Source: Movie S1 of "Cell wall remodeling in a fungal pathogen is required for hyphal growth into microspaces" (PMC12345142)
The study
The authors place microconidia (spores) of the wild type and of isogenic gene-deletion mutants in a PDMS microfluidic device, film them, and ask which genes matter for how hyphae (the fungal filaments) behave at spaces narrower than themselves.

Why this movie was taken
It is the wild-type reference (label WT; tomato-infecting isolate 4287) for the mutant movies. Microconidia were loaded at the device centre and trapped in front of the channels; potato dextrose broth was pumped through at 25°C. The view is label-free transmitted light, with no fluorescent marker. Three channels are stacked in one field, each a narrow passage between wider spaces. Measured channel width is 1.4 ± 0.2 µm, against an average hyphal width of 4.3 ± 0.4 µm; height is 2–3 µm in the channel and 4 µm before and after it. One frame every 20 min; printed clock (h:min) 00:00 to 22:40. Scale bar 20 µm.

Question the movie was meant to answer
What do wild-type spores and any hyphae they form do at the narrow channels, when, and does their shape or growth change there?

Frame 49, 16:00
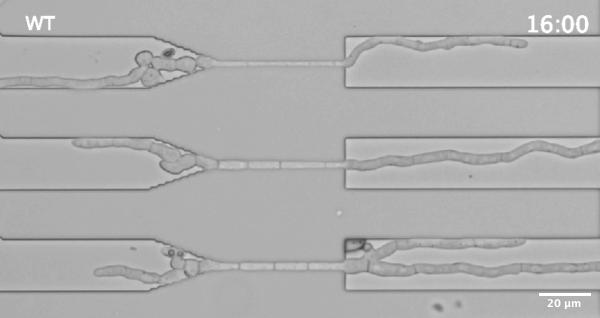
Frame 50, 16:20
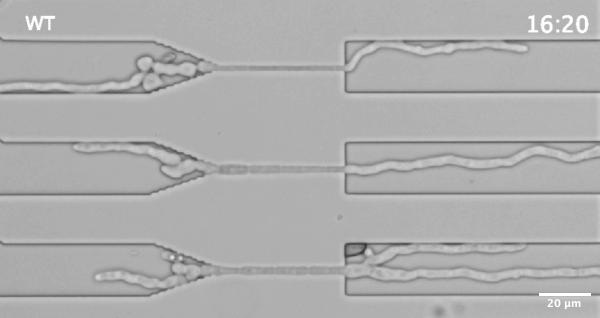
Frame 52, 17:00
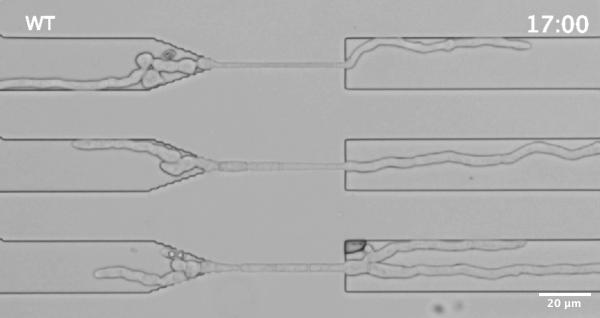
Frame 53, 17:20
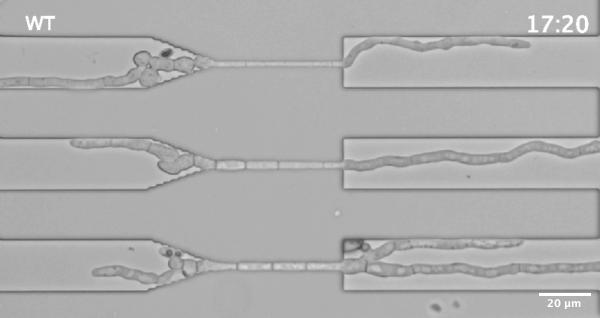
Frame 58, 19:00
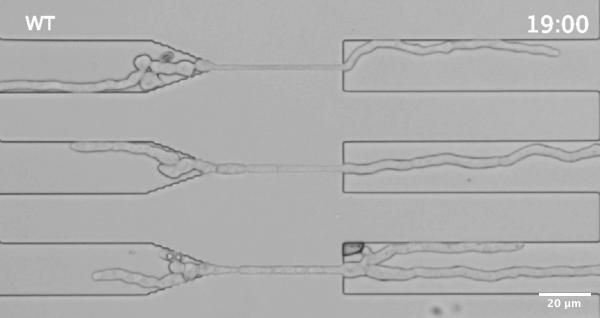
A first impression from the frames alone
A single septum-bounded compartment swells inside the constriction. Seen: this segment is distinct by about 15:20 and looks wider than the next stretch of the same hypha at several focus positions to 22:40. At 09:00-11:00 the confined hypha looked nearly uniform. Known: growth is normally apical and the lateral wall is set, and PDMS is soft. Inference: an old intercalary compartment may have expanded radially long after the tip passed, pushing the PDMS aside. A step at crosswalls suggests neighbouring compartments differ in pressure, wall compliance or vacuolation, which would need restricted septal pores. A local flaw in channel width could also explain it.

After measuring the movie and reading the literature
One walled-off fungal cell widens in a channel
In one of three filmed fungal filaments, a single crosswall-bounded cell near the channel entrance appeared to widen by about half a micrometre some seven hours after the growing tip had left, while the cells beside it hardly changed.

What could not be tested comes first. The movie has no wall dye, depth series, osmotic shift or pore marker, so the cause of the swelling is unknown. The event occurs in 1 of 10 measured compartments, in 1 of 3 hyphae; no other wild-type hypha repeats it.

A hypha that has squeezed through a narrow channel is expected to be finished behind its tip: the tip extends, the side wall sets. In the middle channel, the crosswall-bounded compartment next to the entrance, about 11 µm long, became barrel shaped late in the film.

Focus jumps alter apparent width more than biology does, so widths were compared at equal focus. This compartment gained 0.46 ± 0.05 µm between 08:20-13:00 and 17:20-22:40, against 0.01-0.16 µm in the six other well-resolved compartments. The gain began about 14:40-16:00 and reached 0.59 µm at the end, about seven hours after the tip had left.

Some results weaken this. A time-shift test is borderline: 1 of 36 shifts did as well, p about 0.05, with compartment and onset chosen after looking. A cruder measure of one matched frame pair gave only +0.08 µm. The compartment was already 0.3-0.5 µm wider than its neighbour from about 08:00, and it stands out late partly because its neighbours faded.

The empty channel was uniform, against a moulding flaw. Large contrast losses in neighbours, and an optical model, suggest that changed contents alone would not give this shift, though the neighbours test fading, not brightening. Widening, heightening and lifting cannot be separated.

In the ck1 deletion mutant, neighbouring compartments in two channels diverge visibly, some swelling and others shrinking. Steps at crosswalls are visible by eye in the fmk1 mutant and early in the wild-type holographic movie. The 12 h hog1 movie shows none.

The paper reports that wild-type hyphae widen the channels and infers turgor, but in the passages read does not describe late or single-compartment widening. Its figure of this field stops at 10:00; another wild-type panel seems to show an unremarked bulge. Figures 4 and 5 were not opened. The nearest opened case is Candida in macrophages, where single compartments swell mostly by vacuole growth.

Best reading: a modest, delayed expansion of one old compartment against soft PDMS (0.7). Unequal pressure or closed pores is inference; wall yielding, vacuole growth or early resting-cell formation would do as well.

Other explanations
1. Refractive-index change without change of shape: 0.13. For: neighbours fade at the same time and bright bodies appear at both ends of m1 late. Against: larger contrast changes in neighbours gave little apparent widening; but those were losses, so they test the opposite direction from m1.
2. Lifting of the compartment in z without volume change: 0.08. About 10 focus units of shift would give the same curve (inference, plot). Not testable in one plane.
3. Residual focus, drift or edge-picking error: 0.06. For: the averaged measure gave only +0.08 for one pair and the time test is borderline. Against: controls in the same frames.
4. Channel width flaw: 0.03. Empty channel is uniform and the gain is late.
Causes within the favoured explanation, none tested: wall yielding, vacuole swelling, pressure difference with blocked pores, start of an intercalary chlamydospore (resting cell; F. oxysporum makes these, established knowledge; no thick round wall seen). Uniform PDMS creep explains the entrance-to-exit taper, not a late step between two crosswalls.

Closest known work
Nearest opened for the kind of event: PMC11482207 (Candida albicans in macrophages, passages read): single apical and sub-apical compartments swell, up to about threefold in volume, mostly vacuole. Same: one compartment among crosswalls. Different: fungus, host phagosome, much larger size.
Nearest for the setting: PMC12345142 (source, opened): same device and strain, general channel widening during extension; not time- or compartment-resolved.
PMC8092280 (Fukuda 2021, passages read): same 1 µm channels; tip swelling after exit and more crosswalls in failing hyphae; no compartment swelling inside the channel in those passages.
Abstract only: PMC2695808 (closed sub-apical crosswalls), PMC12069525 (active subapical cells), PMC5519613 (crosswall plugging).
Left as new: a delayed, crosswall-limited widening inside a PDMS constriction in wild-type F. oxysporum, seen once.

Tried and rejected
Averaged-profile minima failed in dark-interior focus and are blurred by tilt; its contrary pair (+0.08) is reported above. Replaced by per-column edges with a focus covariate. The idea that m1 itself gained much contrast was rejected: neighbours faded. The ck1 automatic width gives 4.5-4.8 µm even for an empty channel, so it includes halo and is not used for widths; its raw trends (frames 100 to 150) were middle channel 4.36 to 3.50, 4.52 to 4.82, 4.56 to 6.22 and bottom 4.76 to 5.04, 4.76 to 3.34, 4.48 to 5.66, 4.30 to 5.00. Automatic edge pairing in Movie S8 failed; it is judged by eye. The earlier statement that the time-shift result was the extreme is withdrawn.

